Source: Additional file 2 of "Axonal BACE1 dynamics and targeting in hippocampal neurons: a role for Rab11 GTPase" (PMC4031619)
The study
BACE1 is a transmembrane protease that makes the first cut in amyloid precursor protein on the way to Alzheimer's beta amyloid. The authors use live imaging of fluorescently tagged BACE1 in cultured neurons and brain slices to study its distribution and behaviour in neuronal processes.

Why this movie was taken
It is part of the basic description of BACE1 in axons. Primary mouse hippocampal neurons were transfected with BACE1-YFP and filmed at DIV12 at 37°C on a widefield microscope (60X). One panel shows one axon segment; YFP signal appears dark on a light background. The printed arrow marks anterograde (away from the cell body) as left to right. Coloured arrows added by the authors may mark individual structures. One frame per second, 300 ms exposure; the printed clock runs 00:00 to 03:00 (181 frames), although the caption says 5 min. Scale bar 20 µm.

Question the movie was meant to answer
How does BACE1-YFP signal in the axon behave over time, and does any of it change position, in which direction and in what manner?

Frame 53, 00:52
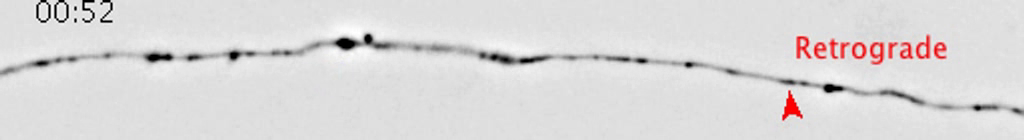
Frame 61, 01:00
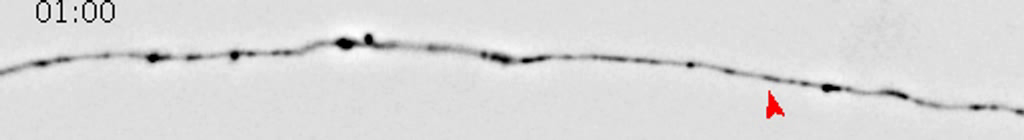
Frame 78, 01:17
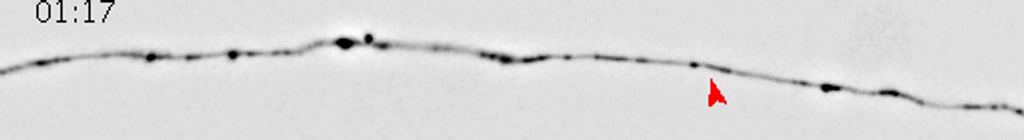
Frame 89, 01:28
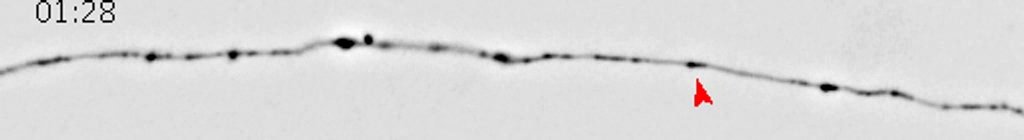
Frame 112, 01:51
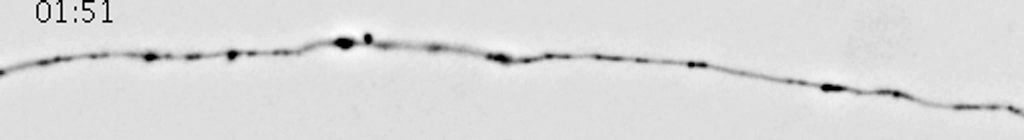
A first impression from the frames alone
BACE1 may shuttle between two sites instead of travelling on. Seen: the flagged retrograde signal leaves the puncta just proximal to the lone distal accumulation, moves about 16 µm somaward by 01:37 following the arrow, and retreats to the double punctum. From 01:52 a signal runs about 10 µm anterograde back toward the starting puncta, arriving by 02:06. At about 02:48 those puncta stretch somaward again and a front advances by 03:00. Inference: the same BACE1, or an exchangeable pool, may patrol a bounded stretch between two sites. Identity is hidden by overlap at both ends, so independent carriers remain possible.

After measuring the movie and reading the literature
A BACE1 carrier leaves, returns, leaves again
In one nerve fibre, what looks like a single elongated package of the enzyme BACE1 travels about 16 µm towards the cell body, pauses, runs back to about where it started and sets off again, which the authors' text and kymograph already cover as carriers that change direction more than once.

The tests that would settle this cannot be run: no carrier is marked individually and the deposited file stops at 03:00. The bounded-patrol idea also meets evidence against it. So the claim kept is narrow: one carrier, in one axon, makes one out-and-back run and starts a third leg.

BACE1 moves along axons in elongated membrane carriers that travel both ways and stop at stationary deposits. The carrier flagged as retrograde leaves x 786 at frame 57, covers 16 µm towards the cell body by frame 99, pauses just proximal to a punctum at x 690, and at frame 112 runs back about 14 µm at 0.67 µm/s. It parks at x 784 from frames 127-128 until 153 and stretches away again from about frame 170. Drift is under one pixel and no frames repeat.

The proximal turn is well supported as one object. Between frames 111 and 112 about 4.3k of signal disappears proximal to the punctum and 4.1k appears over it, then moves out distally; no other of 180 transitions there comes close, and the neighbouring stretch does not change. I put this at about 93%. Across all three legs I put it at about 70%, because several measurements cut the other way. The carrier merges with a compact punctum at x 730 that afterwards sits at about 702. Its signal falls across that merger. The distal site holds 6.7-8.2k before departure but 4.0-5.0k after the return, more than the whole-axon loss of about 10% explains. The parking place drifted by about 1 µm before departure, so the close positional match is only to its last seconds.

A shuttle confined between two sites is not supported. A faster carrier passes both sites early on, and Figure 4C shows a later carrier passing the starting puncta to the large accumulation. Ordinary stop-and-go transport with reversals is enough; what makes the carrier turn is untested. One similar out-and-back of about 6-7 µm is visible in Additional file 3.

The source paper already says several vesicles changed direction, sometimes more than once, after short pauses, citing this movie, and Figure 4A plots this track; Figure 5C shows zigzag tracks in other cells. Other axonal cargoes reverse too. What is left is one carrier's return to near its start and the apparent dragging of one punctum, each seen once.

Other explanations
1. Independent carriers. For: overlap at both ends, traffic both ways, lower distal signal after return. Against: paired one-frame hand-off of about 4k, no change in the neighbouring box, no retrograde front leaving at that moment. About 5% for the return leg; about 25% somewhere in the three legs.
2. Exchangeable pool: membrane exchanged with the 730, 690 or distal puncta. For: signal falls at the merger and at the distal site beyond bleaching. Against: the carrier stays elongated, the compact punctum stays compact. About 30% for some exchange; compatible with the main explanation.
3. True confinement between two preferred sites. For: it parks again near its departure point. Against: one and a half cycles in one carrier, another carrier passes both sites, Figure 4C's carrier passes the start, and the parking position itself wandered by about 1 µm before departure. About 6%.
4. Artefact (drift, focus, splice, overlay). Against: drift under 1 px, no repeated frames, no overlay during the return. Under 1%.

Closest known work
Nearest: PMC4031619 (opened passages, Figures 4 and 5), the source: same movie, same track plotted, repeated direction changes stated. Left over: measured hand-off at the turn, and return to near the start for one carrier.
PMC5132087 (opened passages): BACE1 moves with KIF1A both ways in SCG axons; no return to a parking place in what I read.
PMC9152131 (opened passages): Hrs endosomes in hippocampal axons include a non-processive bidirectional class; other cargo, net displacement under 4 µm.
PMC10657820 (opened passages): recycled synaptic vesicles pause and reverse in five cases (<7% of control tracks); other cargo.
PMC6884526 (opened passages): TrkB amphisomes stop at boutons during mainly retrograde transport; no return runs in what I read.

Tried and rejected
Drift, repeated frames and overlay as causes. Signal amount as a fingerprint: other carriers lie between about 2.5k and 6k and the distal-site balance does not close, so identity rests on hand-off timing and shape. 'Returns within 0.4 µm' as a general statement: narrowed, because the parking position drifted before departure. 'Stationary puncta stay put': withdrawn for the 690 punctum. First Additional file 3 track was limited by its window, so it was repeated with a wider one. A bounded-stretch rule: rejected. A second local out-and-back at x 390-440 in the main movie (frames 84-90 and 149-156) has unequal signal (about 4.3k v 5.9k) and is not counted.

